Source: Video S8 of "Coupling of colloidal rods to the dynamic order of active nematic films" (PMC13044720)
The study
The authors place micrometre-scale magnetic rods in water close to an active nematic film, a dense cell-free layer of microtubule bundles driven by kinesin motors at an oil-water interface, and track the rods to study the film's flow, its order and the forces it generates. The director is the local average orientation of the microtubule bundles.

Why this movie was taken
It is one of several examples in which an external magnetic field turned a rod away from the local director. The field was removed before the video starts. Rods are 10-30 µm long, about 0.4-0.5 µm in diameter, and sit about 5 µm above the film; this rod's exact length and type are not given. Single greyscale panel, apparently bright-field, contrast-enhanced to show the nematic texture. The dark bar is the rod. The view may be centred on the rod and rotated to keep the director horizontal, as in the paper's analysis; this is not stated for the video. Acquisition was 2 frames per second if S8 (1 if S9). No clock or scale bar visible.

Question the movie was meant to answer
What does the rod's orientation do relative to the local director once the field is off, and is the film's texture around the rod affected?

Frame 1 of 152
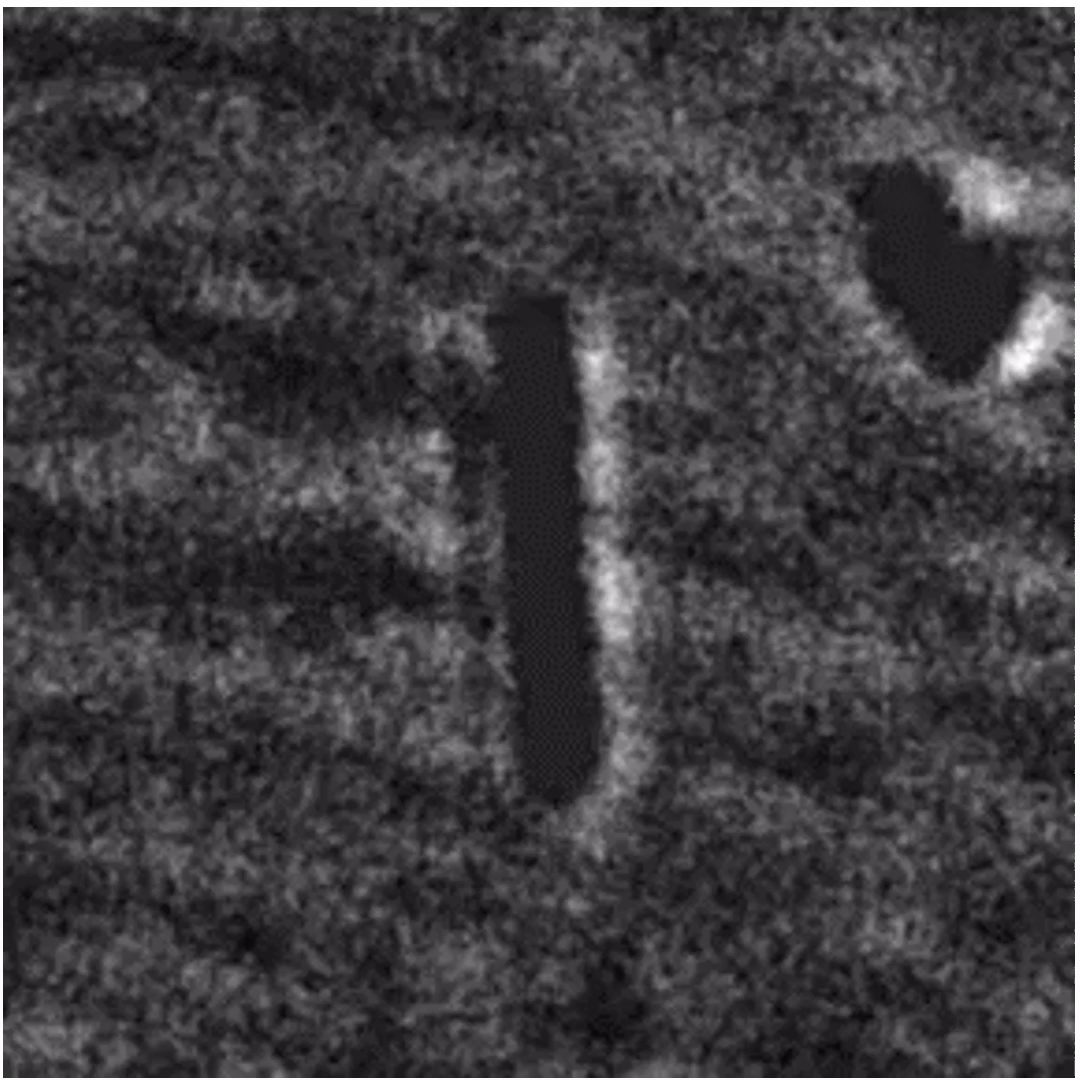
The film is a cell-free layer of microtubule bundles crosslinked by kinesin motors. In such films, motors burning ATP walk along neighbouring microtubules and slide those of opposite polarity apart, so bundles lengthen along their own axis, then bend and buckle, and the layer keeps stirring itself. The film also drags the adjacent fluid. The rod, a passive probe about 5 µm away in the water, has no motors of its own, so any torque on it now should come from that flow or from some other coupling to the aligned film, apart from thermal jostling. The experiment asks whether that torque brings the rod back to the director, and whether the rod disturbs the bundles in return.

At this moment the rod lies steeply across the director, where the field left it, but not squarely: the faint bundle striations are nearly level on one side of it and slope by about 20 degrees on the other, so their average direction is some 70-75 degrees from the rod and the rod already leans 15-20 degrees from true crosswise. No bundles obviously wrap around it, which suggests that the film has not been strongly reoriented. The bright rim along one flank is probably optical, so I would not read it as displaced bundles. A second compact dark body nearby is unidentified, perhaps an aggregate or another particle. One frame cannot show flow or rotation.

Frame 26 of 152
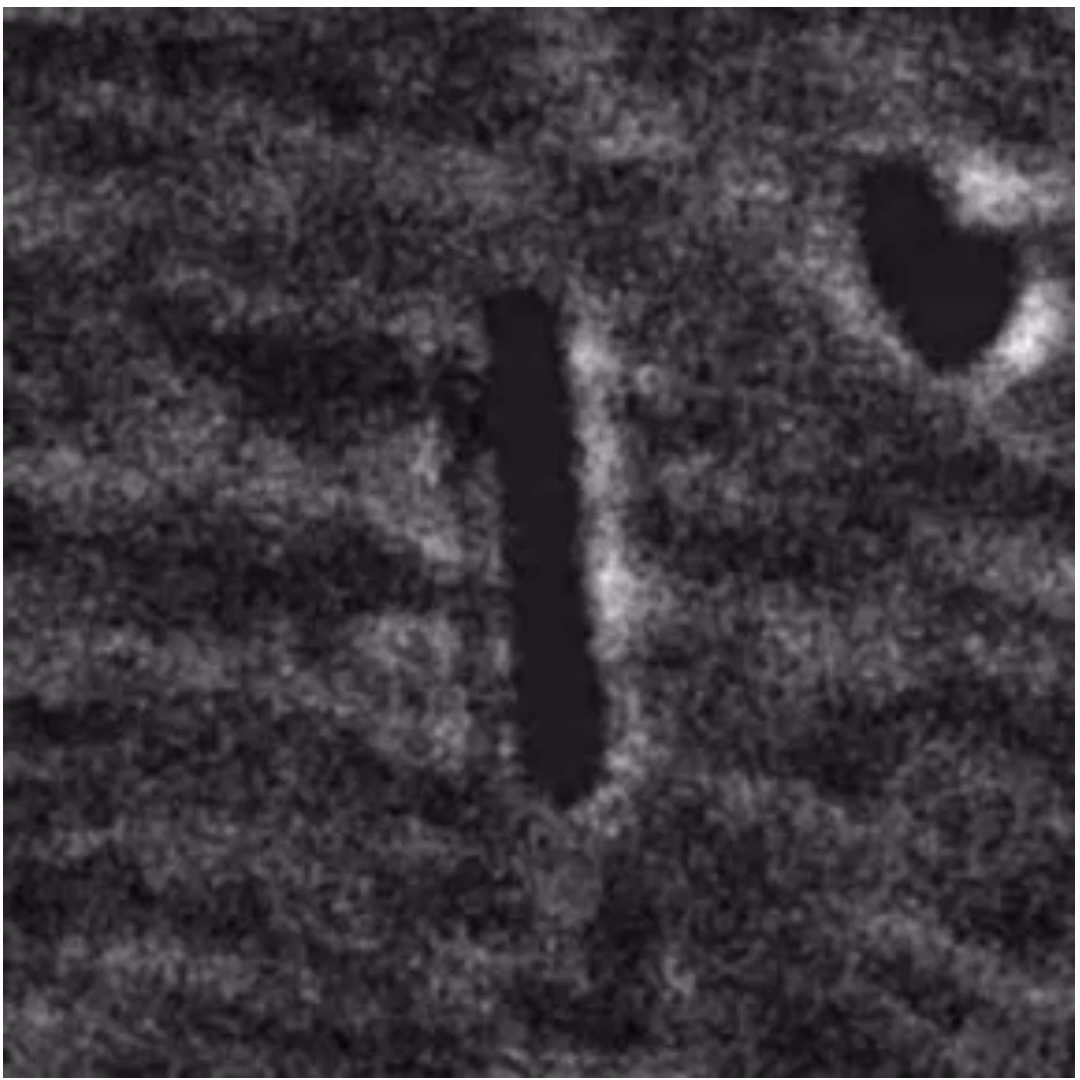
The rod has barely begun to turn: it still lies steeply across the bundles, tilted only about 2 degrees further than before, in the sense that would bring it toward the director. That is too small to separate a torque from the film from thermal jostling or a slight change of view.

The film's fine texture stays the same down to its grain through frame 25, which an active layer could not do if its motors were sliding bundles. The opening image is therefore held, frame 26 is the first new one, and this stretch says nothing about how long the rod resists turning. In that single update the broad striations persist, but those at opposite ends of the view spread apart along the director by about 3% of their separation and close in across it by about 1-2%. That is the first hint that motors are extending the film here, though one step is weak evidence. The bundles do not visibly wrap around the rod, and the second body keeps about the same place beside it.

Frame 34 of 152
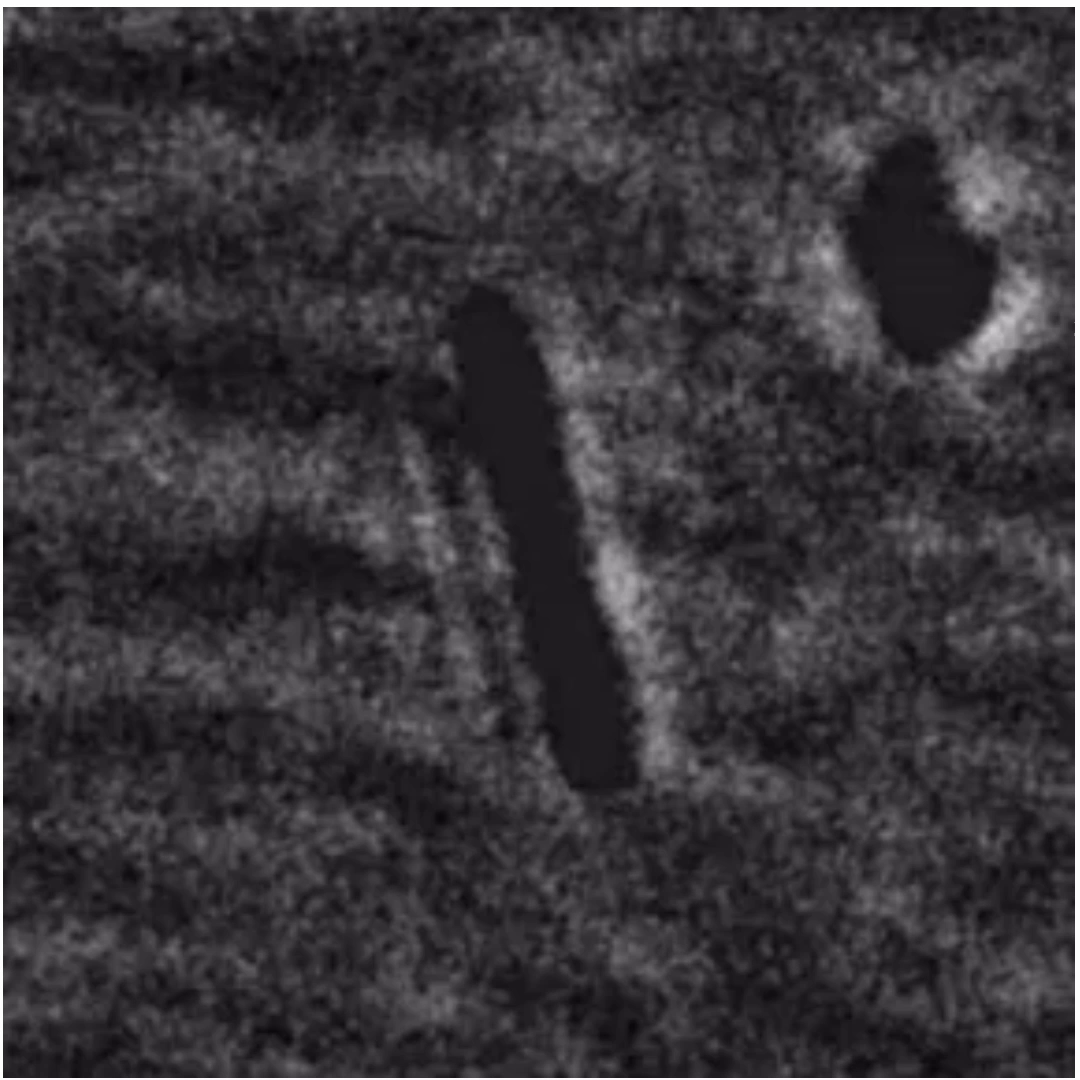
The rod is now clearly turning toward the director: its tilt has grown by about 9 degrees over four fresh images, always in the same direction, which thermal jostling alone is unlikely to produce. The striations around it flatten by perhaps 2-3 degrees in the same sense, so a shared rotation could explain only a small part. The rod now makes an angle of about 66 degrees with them.

Stretching flow along the bundles, as motors slide them apart and drag the water above, is a natural candidate, and the film does appear to extend by 3-4% along the director and to close in by about 3% across it. By rough calculation, however, a thin rod carried by that measured flow would turn only a degree or two at most, so it falls well short. An aligning torque from film elasticity, flow that is stronger or more uneven near the rod, or residual magnetism could add the rest.

The second body does not act as a stretching marker here. It draws nearer the rod along the bundles and slightly farther across them, so its bearing turns about 2 degrees in the same sense as the rod, while its own outline turns the opposite way. The bundles show no clear bending with the rod; the faint lines parallel to its flank are probably optical fringes.

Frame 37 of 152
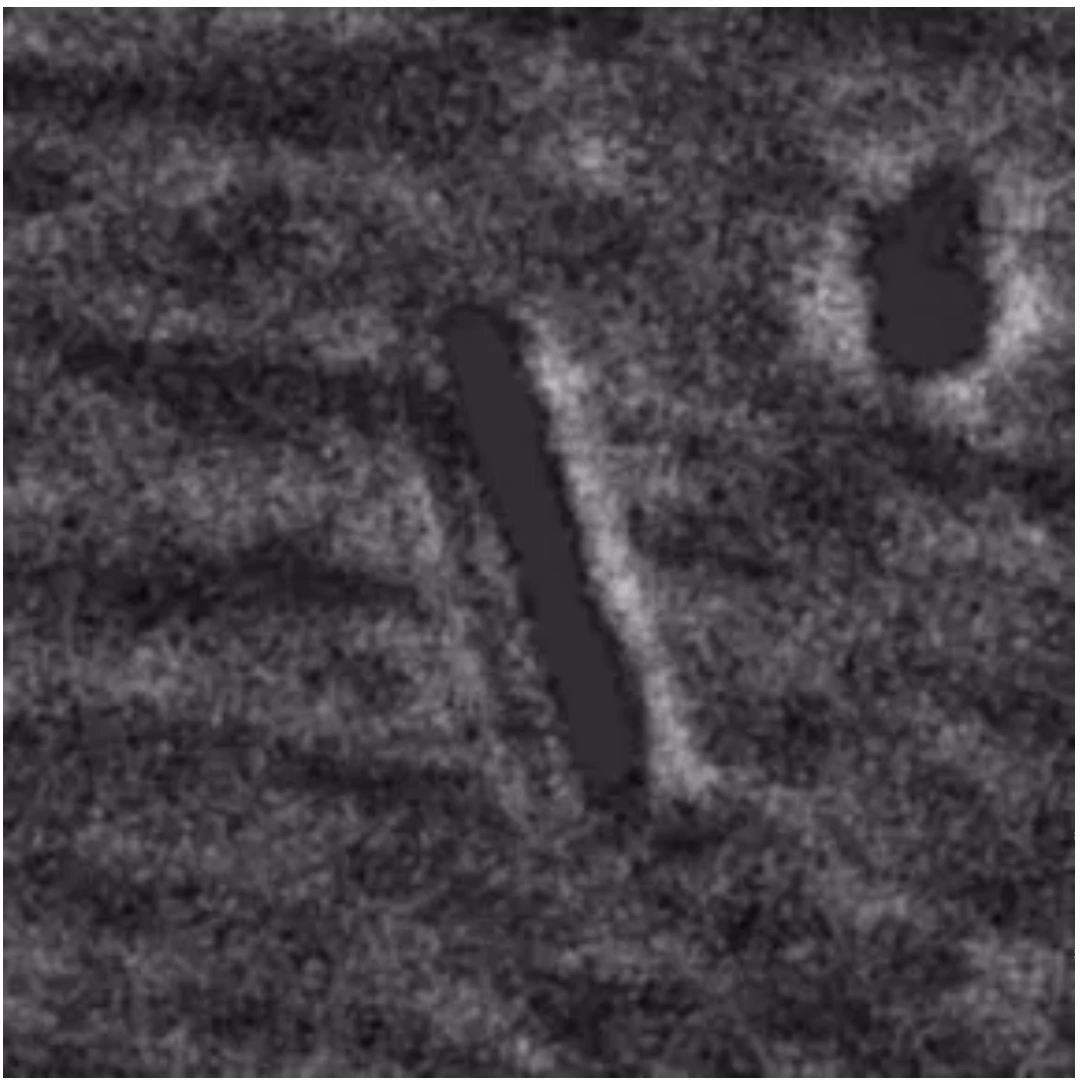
The rod keeps turning toward the director, gaining 3-4 degrees in the same sense, so it now lies about 62 degrees from the bundles. Frames 35 and 36 are one repeated image, so this took two updates.

The second body now behaves more as stretching flow predicts. It draws nearer the rod's level across the bundles while its separation along them grows slightly, so its bearing turns about 2 degrees opposite to the rod. A uniform swirl would turn both the same way; stretching along the director with inflow across it would turn both toward the bundle axis, as seen. Motors extending the film could drive this flow, but the film itself moves too little over two updates to confirm it, and the body's height and changing outline add uncertainty. The previous step, when the body moved the other way, shows how easily its own drift can mislead.

The broad striations keep the slope they had and do not turn with the rod. The flank lines do, supporting an optical origin. The film therefore shows no resolvable reorientation in return.

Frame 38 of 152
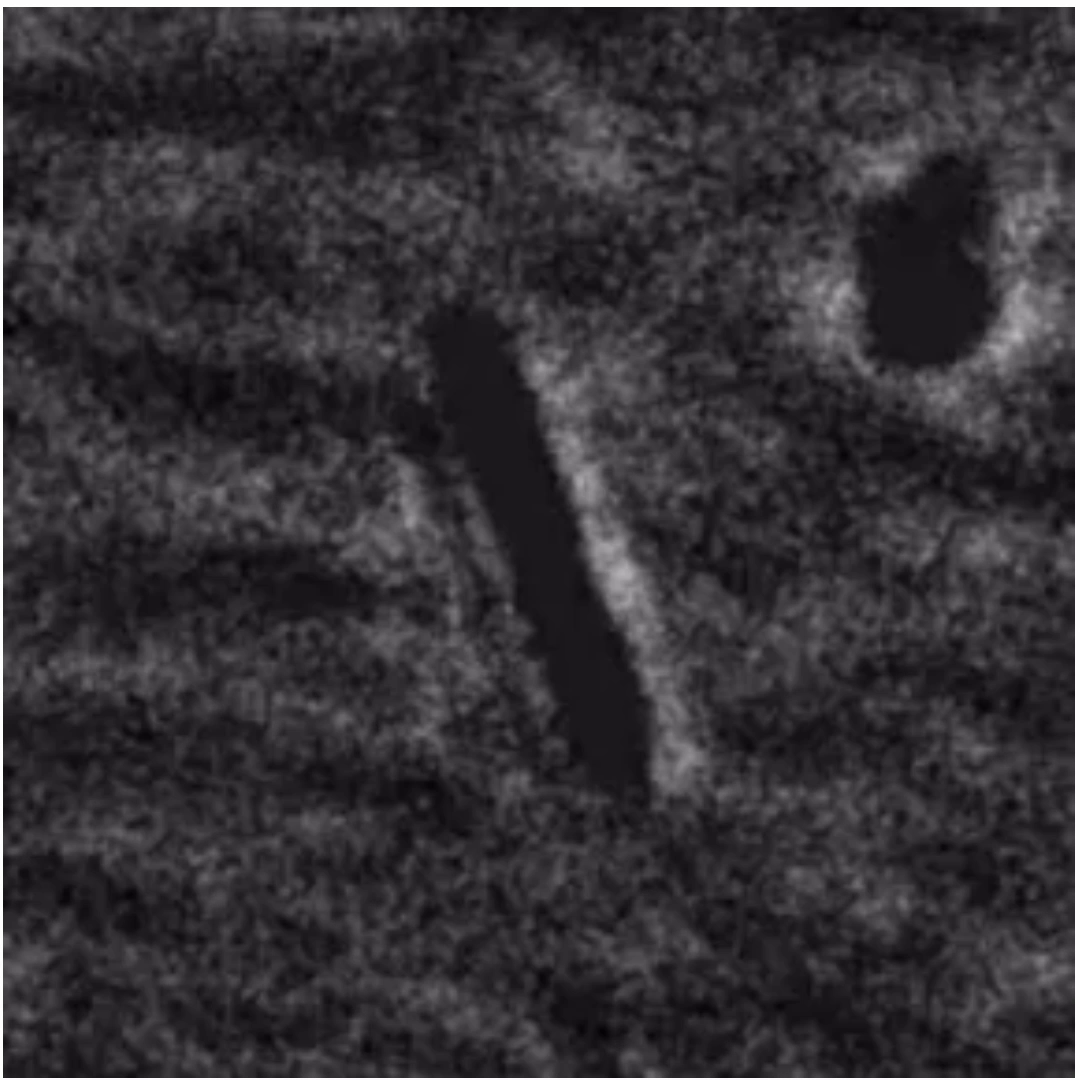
The rod continues toward the director, but only slightly: it gains about 2 degrees, near the limit of what its edges allow, and now lies about 60 degrees from the bundles. The film's fine texture changes, so this is a new image and not a repeat. The rod's apparent thickening comes with overall darkening and is probably a contrast or focus effect.

The second body now weakens my earlier argument. It shifts slightly away from the rod's level across the bundles, undoing part of its approach, and its bearing stays put or turns slightly in the same sense as the rod. The previous inflow may therefore have been drift or outline error, and a weak swirl cannot be excluded here. Stretching flow driven by motor sliding remains plausible, but in one update it should turn the rod by well under a degree.

The broad striations keep their slope and reach the rod's flanks without visibly turning or wrapping, so no feedback on bundle orientation is resolved.

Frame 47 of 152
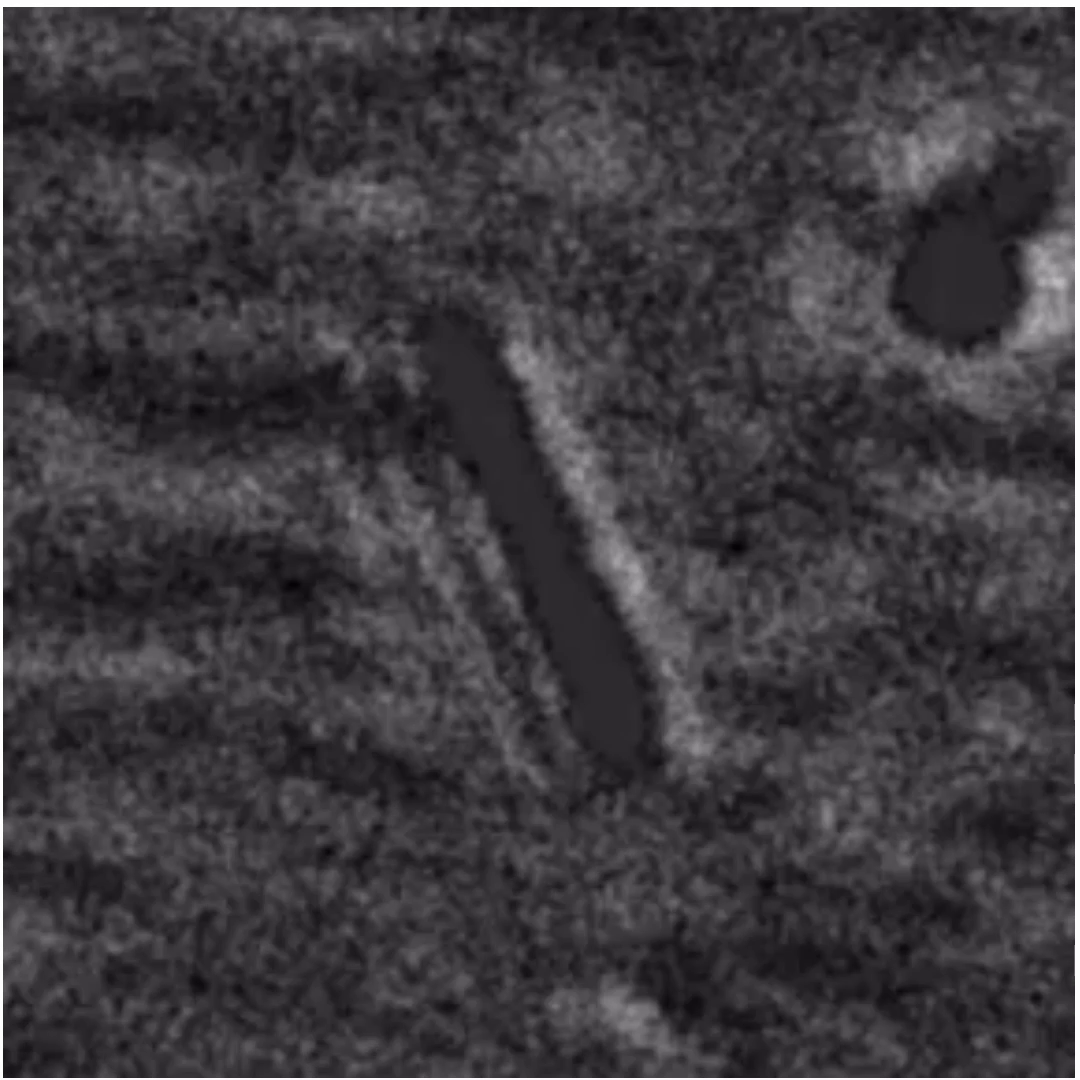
The rod advances toward the director, then slips back: it gains about 4 degrees by frame 43, loses nearly 3 by frame 46 and recovers about 2, ending only some 3 degrees beyond its last position and about 57 degrees from the bundles.

The film does not pause with it. Over the same six images, distant striations spread along the director by roughly 4-5% and close in across it by about 4%, so motor-driven extension continues. By rough calculation that flow, with a slight swirl in the same sense, would turn a thin rod about 4 degrees, close to the net gain. The back-and-forth is therefore more likely thermal kicks or unevenness on the scale of the rod than a lull in the film as a whole.

The second body favours stretching over a swirl in one respect: it moves away from the rod along the bundles by almost a tenth of the rod's length, while its long axis swings toward the director in the opposite sense to the rod's turning. It does not approach across the bundles, however, and part of the swing could be tumbling or reshaping as its smaller lobe becomes more distinct.

The broad striations hold their direction up to the rod, although their finer texture changes. The sharper flank lines follow the rod and are probably fringes, so no bundle reorientation is resolved.

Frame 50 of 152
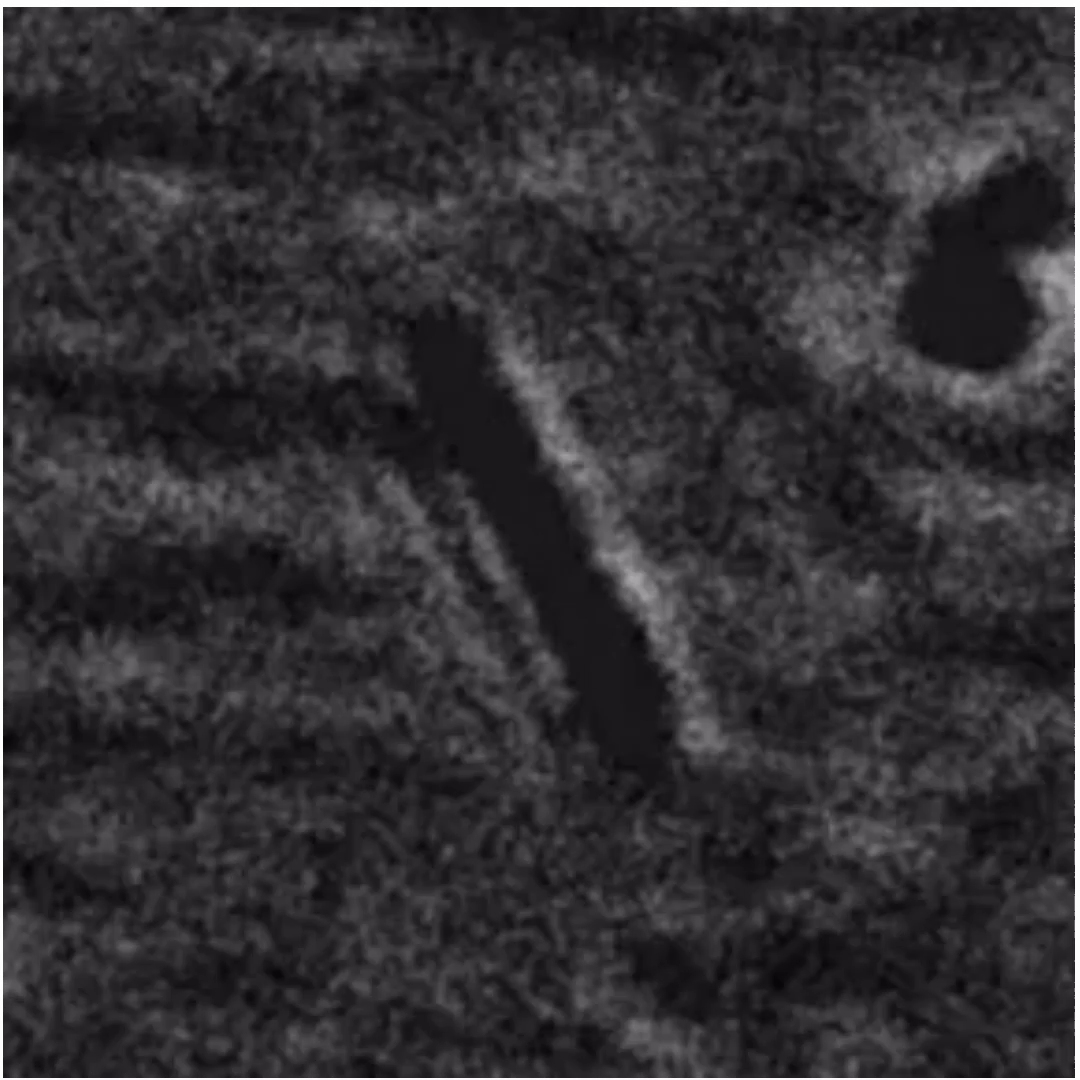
The rod resumes turning toward the director, gaining about 4 degrees to lie about 56 degrees from the bundles. Frame 48 repeats 47, so the gain comes over two fresh images.

The film now shows inflow directly. Striations on the second body's side of the rod shift toward its level by about 2-3% of the rod's length, while those on the far side keep their places. That closing across the director, about 2% over the view, is what motors extending the bundles should produce, although it would turn a thin rod by no more than about a degree, so it does not explain the whole gain.

The second body moves with those striations, approaching the rod's level by a similar 2-3% of the rod's length while its separation along the bundles barely changes. Its bearing turns only about 1 degree opposite to the rod, weakly favouring stretching over a uniform swirl; independent drift could contribute.

The broad striations may flatten by a degree or two, within error, and no bending of bundles around the rod is resolved.

